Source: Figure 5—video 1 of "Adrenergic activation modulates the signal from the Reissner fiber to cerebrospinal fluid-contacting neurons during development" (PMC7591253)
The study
The authors use zebrafish embryos to study the Reissner fiber, a thread of SCO-spondin protein in the cerebrospinal fluid (CSF), and its relation to spinal neurons that contact the CSF (CSF-cNs) and to body axis shape. scospondin icm15/icm15 mutants lack the fiber and have a curled-down body.

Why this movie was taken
It compares CSF-cNs after drug delivery into the CSF. Tg(pkd2l1:GCaMP5G) embryos express a calcium sensor (grey, brighter when calcium rises) in dorso-lateral and ventral CSF-cNs. Paralysed 30 hpf embryos received hindbrain ventricle injections and were imaged 20-60 min later by spinning disk confocal, in the spinal cord above the yolk extension. Four sagittal views, top to bottom: straight control sibling + vehicle (artificial CSF); mutant + vehicle; mutant + epinephrine; mutant + norepinephrine (drugs 3 mM). Acquired at 4 Hz, displayed at 80 Hz; no clock is printed, and the real time per file frame is uncertain. Scale bar 30 µm.

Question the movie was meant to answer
How does calcium activity in ventral CSF-cNs compare between the control and the mutants given each injection?

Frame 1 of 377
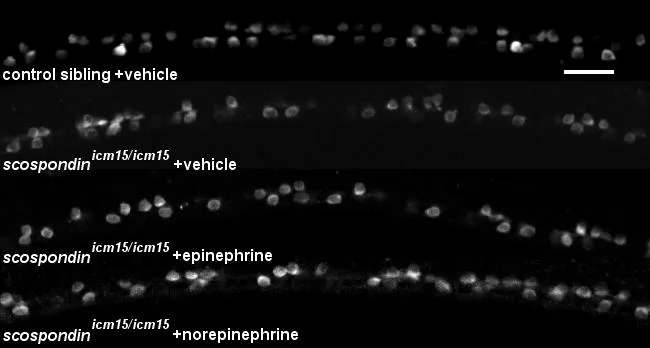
CSF-contacting neurons line the central canal of the spinal cord and extend an apical process into its fluid. In other zebrafish work, they are GABAergic and need the channel Pkd2l1 for spontaneous calcium activity and for sensing spinal bending. The Reissner fiber, stretched along the canal, is thought to help couple the fluid and body bending to these cells. The mutants lack this fiber, so the movie asks whether ventral cells still fire without it and whether epinephrine or norepinephrine in the CSF changes their firing. Paralysis removes muscle-driven bending, so transients should mostly reflect ongoing activity.

At this first moment, two ventral neurons in the control are far brighter than their neighbours, consistent with elevated calcium in individual cells rather than a whole-cord signal. The control cells form dorso-lateral and ventral tiers along a nearly straight canal, whereas the mutant cells follow an arc, matching the curled-down axis. Most mutant cells glow moderately, many as rims around a dim centre, probably the nucleus excluding the sensor. A few are brighter, notably in a crowded cluster with vehicle and in several cells with norepinephrine. One frame cannot separate a transient from strong sensor expression, and display scaling may differ between embryos, so only changes within each cell will report activity.

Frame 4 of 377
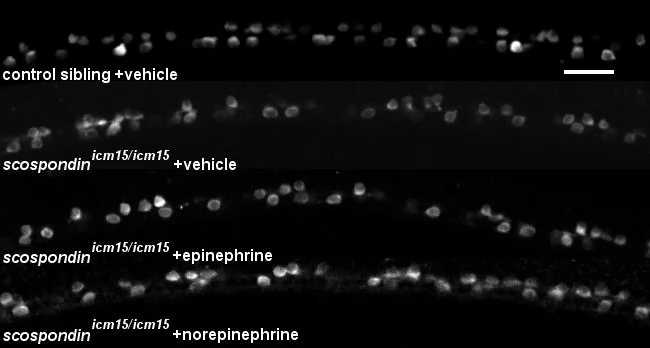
One CSF-contacting neuron in the epinephrine-injected mutant appears to be starting a calcium transient. Its soma, already brightest along its lower side at the start, brightens by the next frame and stays bright, while the neuron just beneath it remains a moderate ring with a dim centre. A rise confined to one of two adjoining cells fits calcium entering that cell, and argues against a focus shift or a drug effect spreading through the whole cord. Pkd2l1 opening is a likely source, though voltage-gated channels could contribute. The cell is the upper of the pair, so it may be dorso-lateral, and it cannot yet count toward ventral activity. An isolated neuron farther along that cord also rises, by about 40%, so more than one cell is active.

The two bright control neurons hold their level, which fits sustained calcium or slow decay of the sensor, but equally strong expression. A dimmer ventral control cell is already rising. The vehicle and norepinephrine mutants show no clear change beyond flicker. An interval this short cannot establish that they are silent, nor that epinephrine caused these rises.

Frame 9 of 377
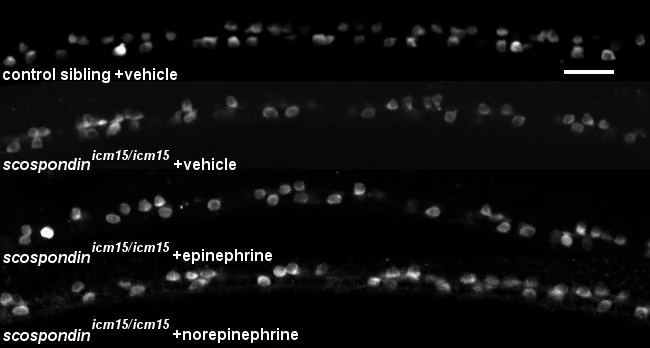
A second CSF-contacting neuron in the epinephrine-injected mutant fires a large calcium transient. Its soma is a dim-centred ring at first, brightens over two or three frames and then stays near its peak, while the pair of cells beside it hardly changes. It sits in line with the lower row of cells, so it is probably ventral. A fast rise confined to one cell fits a burst of calcium entry, perhaps Pkd2l1 opening that depolarises the cell and recruits voltage-gated channels. The dim centre probably disappears because the display saturates.

The upper neuron noted earlier is now fading, as is another cell nearby, fitting calcium clearance and sensor unbinding after a transient. In the control, one of the two bright ventral neurons also dims, so its brightness was at least partly calcium, not just expression; the other stays bright. Vehicle and norepinephrine mutants show no clear transient. These cells can therefore fire without the fiber, but one event cannot credit epinephrine.

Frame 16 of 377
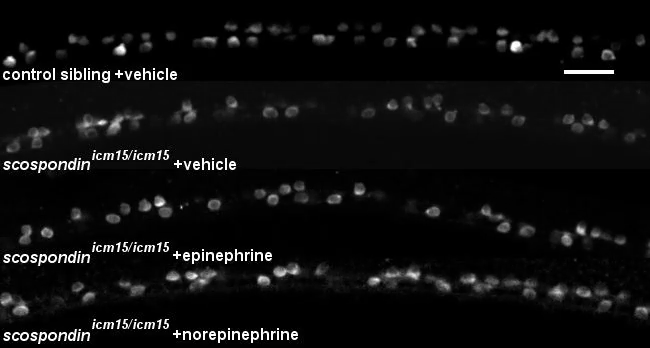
The active ventral neuron in the epinephrine-injected mutant is clearing its calcium. Its soma holds near peak for a frame or two, then falls steeply and returns to a dim-centred ring, while the pair beside it stays steady. Recovery of the ring supports a real transient in one cell: calcium entry stops, pumps and buffers lower free calcium, and the sensor releases it. The visible fall mixes these steps, so it does not time channel closure. Meanwhile the upper neuron that fired first brightens again, suggesting renewed calcium entry rather than plain decay.

In the control, ventral neurons change out of step. One of the two brightest dims, the other brightens further, a ventral cell at the edge of the field rises over several frames, and another finishes a transient. Both bright cells have now changed, so their brightness was not just strong expression. Without muscle-driven bending, this asynchrony fits spontaneous, cell-by-cell activity, probably through Pkd2l1.

The vehicle mutant's cells, including the bright cluster, hold their levels. With norepinephrine, one lower-row neuron brightens slightly and recedes, too small a change to count as a clear transient. The contrast with the control is suggestive, but the interval is too short to call either inactive.

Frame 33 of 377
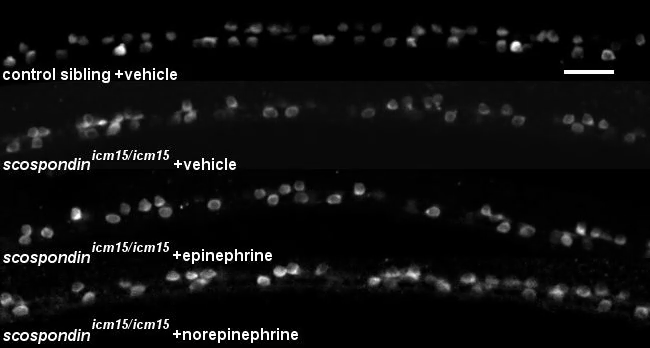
An isolated CSF-contacting neuron in the epinephrine-injected mutant switches on strongly. This soma, in the stretch before the earlier upper cells, showed a small rise at the start of the movie, then stays a dim ring for most of this interval, brightens on one side and fills with signal, while the cells flanking it hold nearly steady. The steep rise suggests sudden calcium entry, perhaps a Pkd2l1 opening large enough to recruit voltage-gated channels. The cell sits above the line of the lower row, so it is probably dorso-lateral and does not clearly add to ventral activity. The upper neuron that fired first brightens once more and only then clears, so it had a second bout of calcium entry.

In the control, a ventral neuron in the middle of the cord has the largest change, nearly doubling within a few frames and then losing most of its signal. The ventral cell at the edge of the field decays unevenly, while the two brightest ventral cells dip and partly recover at different moments, as expected from independent spontaneous events. The vehicle and norepinephrine mutants show no clear transient, which lengthens their quiet period without showing that they are inactive.

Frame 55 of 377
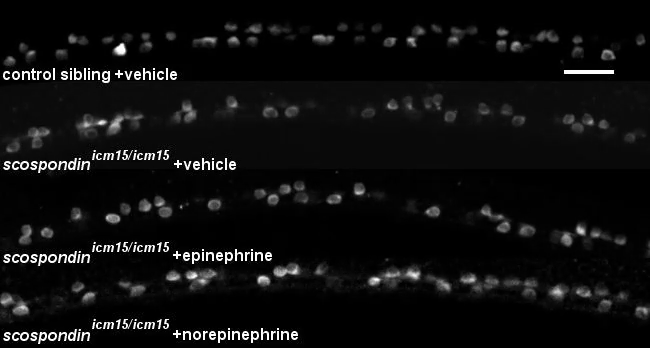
The isolated neuron in the epinephrine-injected mutant completes its transient. Its soma fills with signal just after the last note, falls sharply, then fades more slowly to a dim ring. Calcium entry has probably stopped, leaving clearance and sensor unbinding to shape the tail.

As it fades, its lower-row neighbours show smaller rises. The neuron on one side brightens by about 80% and then recedes, and the oval neuron on the other brightens later and is still raised. Both are probably ventral, so they suggest ventral activity without the fiber. Their order could reflect local coupling, but independent firing explains it equally well, and epinephrine's role remains unproven.

In the control, one of the two brightest ventral neurons falls in steps to near its neighbours' level, while the other dips and then regains a strong signal. At least three dimmer ventral neurons along the middle of the cord fire as well, each at its own time and roughly doubling or tripling its signal, so activity is spread across the ventral row. The upper row stays steady. Cells in the vehicle and norepinephrine mutants show no sharp transient, so their quiet period lengthens.

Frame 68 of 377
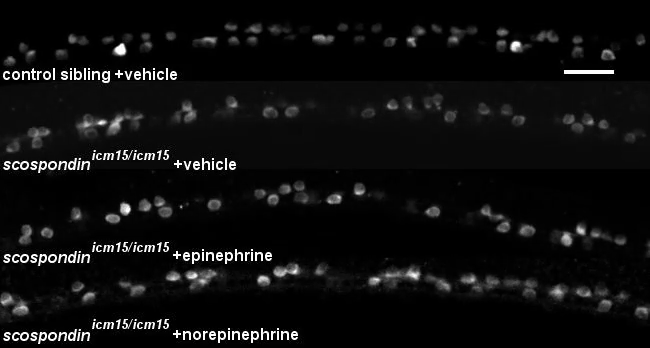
The oval, probably ventral neuron in the epinephrine-injected mutant goes on to fire a full calcium transient. Its soma climbs within two frames to saturation, then declines over several frames to a dim-centred ring, as expected when entry stops and clearance takes over. Farther along the cord, another lower-row neuron flashes and recedes much sooner, suggesting a smaller calcium load. Only after the oval cell has largely recovered does the neuron just above it brighten, slowly and then steeply. That delay argues against a shared focus shift; weak coupling or chance could explain the order.

In the control, one ventral neuron stays very bright while a distant one rises in steps from near its neighbours' level to a strong signal. A mid-cord ventral cell rises and then falls to a low level over the same frames, again independently. Cells in the vehicle and norepinephrine mutants do not change beyond flicker. Ventral firing without the fiber is now better supported in the epinephrine embryo, although one animal cannot show that the drug caused it.

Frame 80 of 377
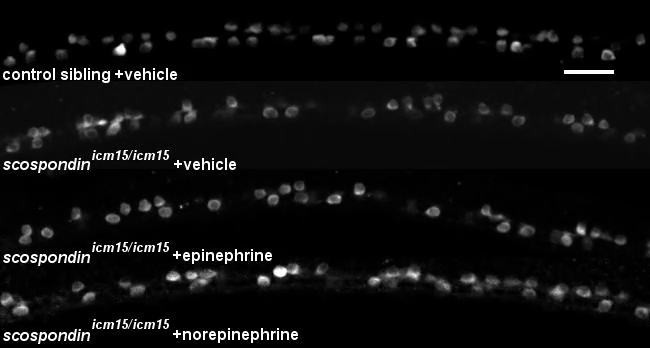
Two CSF-contacting neurons in the norepinephrine-injected mutant fire that embryo's first clear transients. The first brightens by about 40% and is already receding when a second, farther along, climbs steeply to saturation by the last frame, while the cells touching it barely change. So steep a rise after a long quiet period suggests sudden calcium entry, perhaps Pkd2l1 opening amplified by voltage-gated channels. These cells can therefore still fire, and their earlier silence was low activity rather than incapacity. Both sit above the lower row, so they may be dorso-lateral and cannot yet count as ventral activity.

In the epinephrine mutant, the neuron above the oval cell falls quickly back to a dim ring, completing a brief transient, and no new large event follows. In the control, the distant ventral neuron that had risen loses about half its signal within a few frames, while the brightest stays very bright. Two dimmer ventral control cells also fire, one of them rising to more than twice its resting level, again out of step. The vehicle mutant's cells remain steady.

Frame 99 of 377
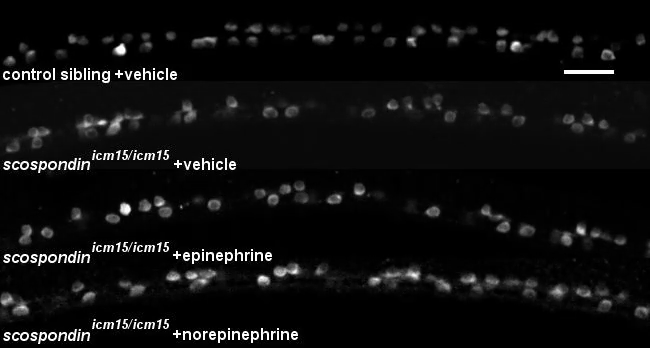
The firing neuron in the norepinephrine-injected mutant clears its calcium. Its soma holds near peak briefly, drops steeply, then sinks more slowly to moderate brightness, so calcium entry has probably ended while pumps and sensor unbinding shape the tail. The adjacent lower-row neuron brightens modestly during that fall and stays slightly raised. It is probably ventral, but so small a change is only weak evidence of ventral activity, and scattered light cannot explain a rise that outlasts its bright neighbour.

In the epinephrine mutant, the neuron above the oval cell has two transients. A smaller one nearly doubles its signal and clears, then a second climbs over several frames to saturation while the oval cell stays a ring. Another upper neuron nearby flashes briefly between them. Their position suggests dorso-lateral identity, so they do not clearly add to the ventral count.

In the control, the distant ventral neuron rises, dips and rises again while the brightest stays very bright. A mid-cord ventral neuron abruptly triples its signal late in the interval, so spontaneous calcium entry recurs in several ventral cells. The vehicle mutant's cells remain steady, making low activity there more convincing.

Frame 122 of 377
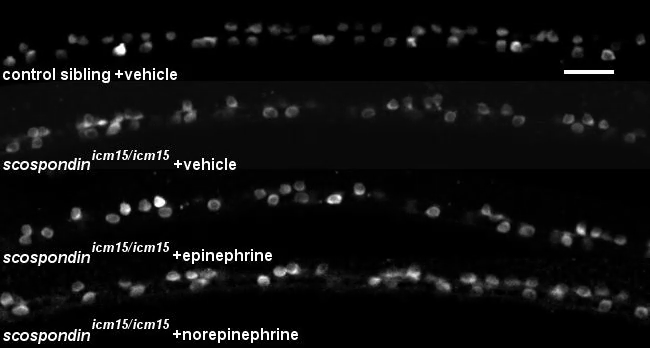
A lower-row CSF-contacting signal in the norepinephrine-injected mutant fires a large calcium transient, the first clear and probably ventral event in that embryo. From barely visible, it rises to about three times its resting level within a few frames, holds for several more and then clears, while the two cells just above it barely change. The active area is elongated, so it may include two touching cells or a soma and its process. At nearly the same time, an upper neuron elsewhere on that cord almost doubles its signal and recedes. Ventral cells can therefore fire strongly here without the fiber, though norepinephrine's role is unproven.

In the epinephrine mutant, activity moves between neurons. The neuron above the oval cell stays saturated briefly, then fades unevenly, as a neuron two cells along, above a steady lower partner, brightens to saturation. Both are probably dorso-lateral. In the lower row, one neuron fires and clears, and another farther along is still climbing; both are probably ventral.

In the control, the brightest ventral neuron dims and recovers while others fluctuate separately, consistent with repeated spontaneous entry. The vehicle mutant's cells show no change beyond flicker.

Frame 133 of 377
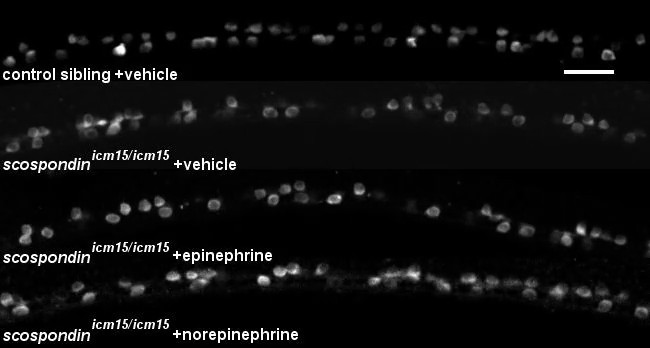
Several CSF-contacting neurons in the epinephrine-injected mutant are clearing calcium at different rates. The upper, probably dorso-lateral neuron that had just saturated drops sharply, brightens again over a few frames, then falls to a ring by the end. Its lower partner stays steady, so the rebound suggests a second bout of calcium entry within that cell rather than passive clearance or a focus shift. The neuron above the oval cell brightens slightly, then sinks to moderate brightness. The lower-row neuron farther along stays bright for most of the interval and then dims, though it is still above its resting level, a slower and probably ventral transient. At the end of the imaged cord, the lower cell of a touching pair has just brightened on one side, perhaps starting another.

In the control, the distant ventral neuron holds and then fades while the brightest stays very bright. Three other ventral cells change in between, including a mid-cord neuron that doubles its signal, so they remain out of step. The vehicle and norepinephrine mutants show no clear transient. In the mutants, activity is most evident here with epinephrine, although much of it is not clearly ventral.

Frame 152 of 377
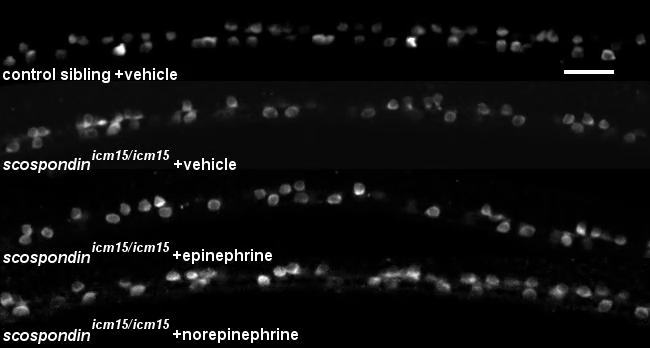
The lower cell of the touching pair in the epinephrine-injected mutant completes the transient it was starting. Its soma brightens to twice its resting level early in the interval, then drops to a dim ring within a few frames, while the cell above it barely changes. So brief a rise suggests a small calcium load, cleared soon after entry stops. It is probably ventral. Almost at the same moment, another lower-row neuron near the opposite end of the cord brightens and recedes, adding a second probable ventral event without the fiber.

Elsewhere on that cord, the upper neuron touching a lower cell brightens, eases back, then brightens strongly at the end while its partner stays steady, suggesting repeated calcium entry in one probably dorso-lateral cell. Farther along, the lower-row neuron that was clearing returns to a ring.

In the control, the distant ventral neuron that was bright earlier settles to a moderate level. A different ventral neuron climbs, dips and climbs again to become one of the two brightest, so strong activity passes from one cell to another. The vehicle and norepinephrine mutants show no change clearly beyond flicker.

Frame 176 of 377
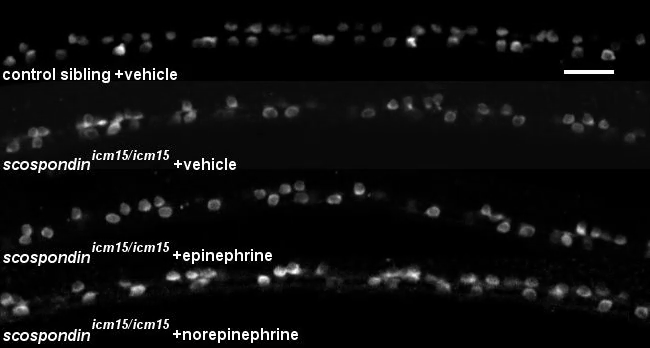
Two upper, probably dorso-lateral CSF-contacting neurons in the epinephrine-injected mutant have transients one after the other. The cell touching a lower neuron stays bright briefly, then drops steeply to a ring as calcium entry stops and clearance dominates. Next the oval lower neuron, probably ventral, shows a modest rise of about 40%, and as it fades the cell above it fills with signal and clears just as quickly. Neighbours thus brighten in sequence rather than together, which excludes a shared focus shift; weak coupling or chance could explain the order.

In the norepinephrine mutant, the upper cell of a touching pair at the end of the cord fires a brief transient, gaining about 60% before fading. Later, another upper neuron brightens and stays raised, and a lower-row cell brightens slowly, perhaps a weak ventral rise. Several cells elsewhere shift together in a single step early on, so slow changes in this embryo may partly reflect focus.

In the control, the brightest ventral neuron loses part of its signal late in the interval, as it has done before, so its brightness is partly elevated calcium. The other bright cell dips and recovers separately. The vehicle mutant's cells hold steady, extending their quiet period.

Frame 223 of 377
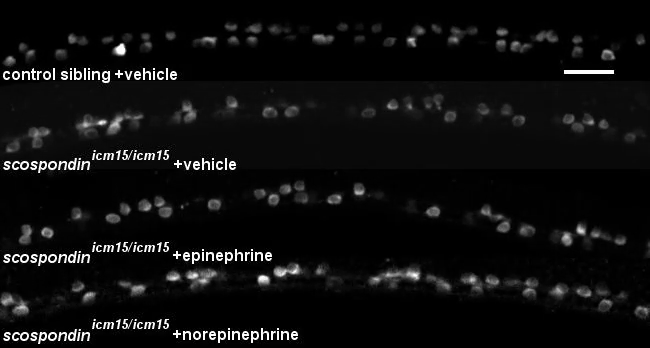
Two CSF-contacting neurons in the crowded cluster of the vehicle-injected mutant fire small calcium transients, the first clear events in that embryo. One brightens over several frames, holds and then clears; soon afterwards a second, a few cells along, rises and falls more briefly. Each gains roughly 50–60% while its neighbours stay steady, so these are single-cell events and not a focus shift. The first lies low in the cluster and may be ventral; the second's row is unclear. Without the fiber, activity is therefore greatly reduced but not absent, even without an added drug.

In the epinephrine mutant, the saturating transients pause, but moderate ones continue. The neuron above the oval cell nearly doubles its signal, both cells of the touching pair fire in turn, and the isolated lower-row neuron, probably ventral, brightens repeatedly. There is no steady, drug-driven rise across all cells.

In the control, the brightest ventral neuron climbs back to saturation as another sinks to moderate brightness, and several dimmer ventral cells fire separately. In the norepinephrine mutant, a lower-row neuron fluctuates upward, possibly a small ventral rise, while the lower cell of a touching pair slowly fades.

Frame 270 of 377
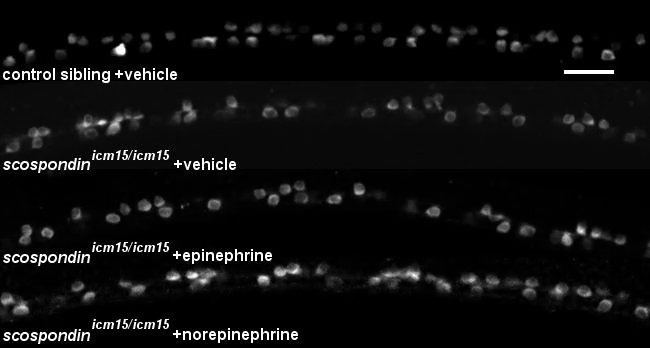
Two probably ventral neurons fire at different times in the epinephrine-injected mutant. A lower-row cell near the middle of the cord first brightens by about 70% and recedes. Later, one near the end of the cord starts moderately bright, eases, rises to near saturation and is already fading by the last frame. A smaller neighbour of this second cell brightens modestly at almost the same time, but the cell directly above it barely changes, so calcium probably entered individual cells before clearance took over. The isolated lower-row neuron that was raised at the last note sinks back to a dimmer ring. Ventral firing therefore continues here without the fiber, though sparsely.

In the norepinephrine mutant, the lower-row neuron that had brightened loses much of its signal early and stays moderate. This may be a real, probably ventral calcium change or slow focus drift, and no large event follows.

In the control, the brightest ventral neuron holds near saturation while other ventral cells fire separately. One abruptly doubles its signal late in the interval, and two more rise nearer the middle of the cord, so activity remains widespread in the row. The vehicle mutant's cells show no change beyond flicker.

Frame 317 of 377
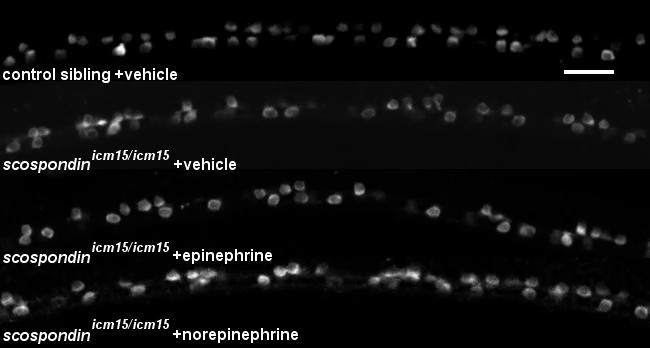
Two CSF-contacting neurons in the norepinephrine-injected mutant fire brief, separate calcium transients. First, the lower cell of a touching pair at one end of the imaged cord brightens by about half and then recedes while its partner changes little. It is probably ventral, adding a second clear ventral cell to the one that fired earlier. Later, a neuron near the opposite end fills with signal, more than doubling, and is back to its moderate level by the last frame; its row is ambiguous. Brief calcium entry into each cell, then quick clearance, would explain this. Their separation in time and place argues against a shared focus shift or a cord-wide drug response, and the drug's role remains unproven.

In the epinephrine mutant, ventral changes are smaller: the isolated lower-row neuron rises by about 40%, and the recently active cell near the cord's end fluctuates. In the control, a mid-cord ventral neuron fires strongly and clears, and at least two other ventral cells have separate transients, while the brightest stays high and then eases. One upper cell shows a small brief rise, unusual in a row that has stayed quiet. The vehicle mutant's cells remain steady.

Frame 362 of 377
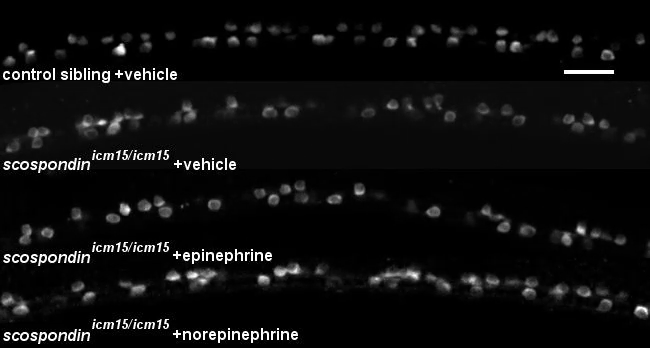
A faint lower-row neuron in the norepinephrine-injected mutant fires a large calcium transient, rising to about four times its resting signal and clearing within some fifteen frames, while the cells near it stay steady. It is probably ventral, and its dimness at rest hides how large the relative change is. In the last frame, another neuron in line with the lower row brightens sharply at the very end of the imaged cord, so ventral firing recurs here in different cells.

In the epinephrine mutant, the upper, probably dorso-lateral neuron beside the oval lower cell fires three times. Its signal first doubles and clears, then rises much higher and returns to a dim ring, then climbs strongly again by the last frame, while its oval partner changes little. Recovery between peaks suggests calcium was cleared and then entered again, perhaps through renewed Pkd2l1 opening. Farther along, the probably ventral cell near the cord's end brightens early, stays high for several frames and subsides.

The control's brightest ventral neuron dips and recovers, while other ventral cells fire separately, one doubling its signal. The vehicle mutant's cells remain steady; with one embryo per condition, the difference fits a drug effect but cannot prove it.

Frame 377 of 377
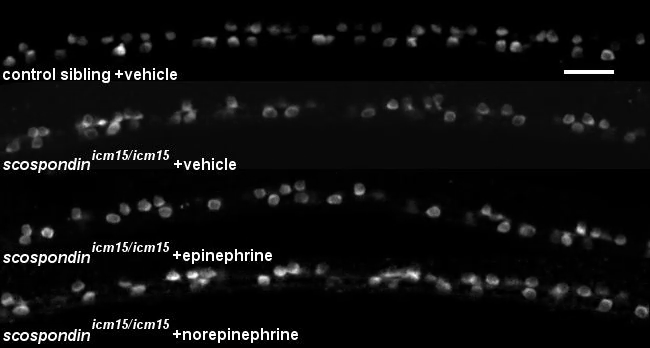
The probably ventral neuron at the end of the norepinephrine-injected cord completes a large calcium transient. Its soma nears saturation, holds for a few frames, then drops to a dim-centred ring by the end, while its nearest neighbour stays steady. Calcium probably entered in one strong burst, perhaps through Pkd2l1 with voltage-gated amplification, before clearance took over. It joins earlier large events in other lower-row cells of this embryo, each a single burst rather than repeated firing.

In the epinephrine mutant, the upper neuron beside the oval cell returns quickly to a ring, ending its latest transient. A lower-row neuron beside the touching pair at one end then brightens and is just starting to fade, adding probable ventral activity.

The control's brightest ventral neuron recovers a little and then dims by the end, while other ventral cells still fluctuate, and the vehicle mutant's cells remain steady. Across the movie, ventral activity is frequent and widespread in the control, limited to two small events of uncertain row with vehicle in the mutant, and sparse but recurrent with either drug. That fits partial restoration without the fiber, but one embryo per condition cannot establish the drugs as the cause.

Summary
CSF-contacting neurons border the central canal, and other work links their spontaneous calcium activity to Pkd2l1 (PMC6143598) and, in larvae, to an intact Reissner fiber (PMC10617989). These embryos are paralysed, so transients should not depend on muscle-driven bending. Times are file frames, because real time is uncertain.

In the control, about eleven of the 34 visible cells fire clearly, nearly all in the ventral row. Several fire again and again, out of step; the upper row stays almost silent. The brightest ventral cell stays high with repeated dips. In the vehicle-injected mutant only two of 33 cells show clear transients, each a single rise of about 50–60% between frames 189 and 215. In the epinephrine-injected mutant about ten of 28 fire, including probably ventral cells around frames 4–16, 55–68, 105, 122–152 and 242–270, and near the end. The two most active cells are upper ones. In the norepinephrine-injected mutant about ten of 31 fire, each essentially once, from frame 76 on. The large lower-row events fall around frames 103–110, 334 and 366, with a smaller one at 292. Calcium entry followed by clearance explains these transients, but the channels involved were not tested here.

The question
Ventral activity is widespread and repeated in the control, nearly absent in the vehicle-injected mutant, sparse but recurrent with epinephrine, and limited to isolated single bursts with norepinephrine. This fits partial recovery of ventral activity after either drug, without restoration to the control level.

The movie answers the question partly. Control ventral cells change throughout, for example at frames 20, 47, 92, 156, 259 and 296. The epinephrine ventral transients show at 9, 57, 64, 105, 130, 139, 242 and 267, the norepinephrine ones at 106, 292, 334 and 366, and the two vehicle events at 197 and 212. One embryo per condition, ambiguous cell rows, a small focus or tissue step with norepinephrine near frame 153, and unmatched display scaling prevent a quantitative or causal conclusion.

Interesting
Upper cells fire repeatedly with epinephrine (frames 1–33, 68–176 and 326–362), while upper cells in the control are almost silent. The drug may recruit dorso-lateral cells, or some of these may be ventral cells displaced in a tilted, curved cord. I am confident of the events and unsure of the cause. Imaging the same embryos before and after injection, with subtype markers and adrenergic blockers, would test this.

Several control ventral cells fire many times, whereas norepinephrine cells mostly fire once and the few vehicle events last about as long as the drug ones. The drugs may therefore raise the chance of firing without changing the event itself. The action could be indirect: a companion movie of this study shows Adrb2 in ventral midline domains next to these neurons but not in them. Confidence is low to moderate, because saturation hides peaks in the brightest cells. Recordings from single cells, with Adrb2 or Pkd2l1 removed, would help.

Neighbouring active cells in the epinephrine mutant fire within a dozen frames of each other more often than shifted copies of their traces do, whereas neighbouring control cells do not. This could reflect local coupling, a shared fluid signal or a shared period of excitability, and with one embryo my confidence is low. Stimulating single cells or blocking gap junctions would test coupling.

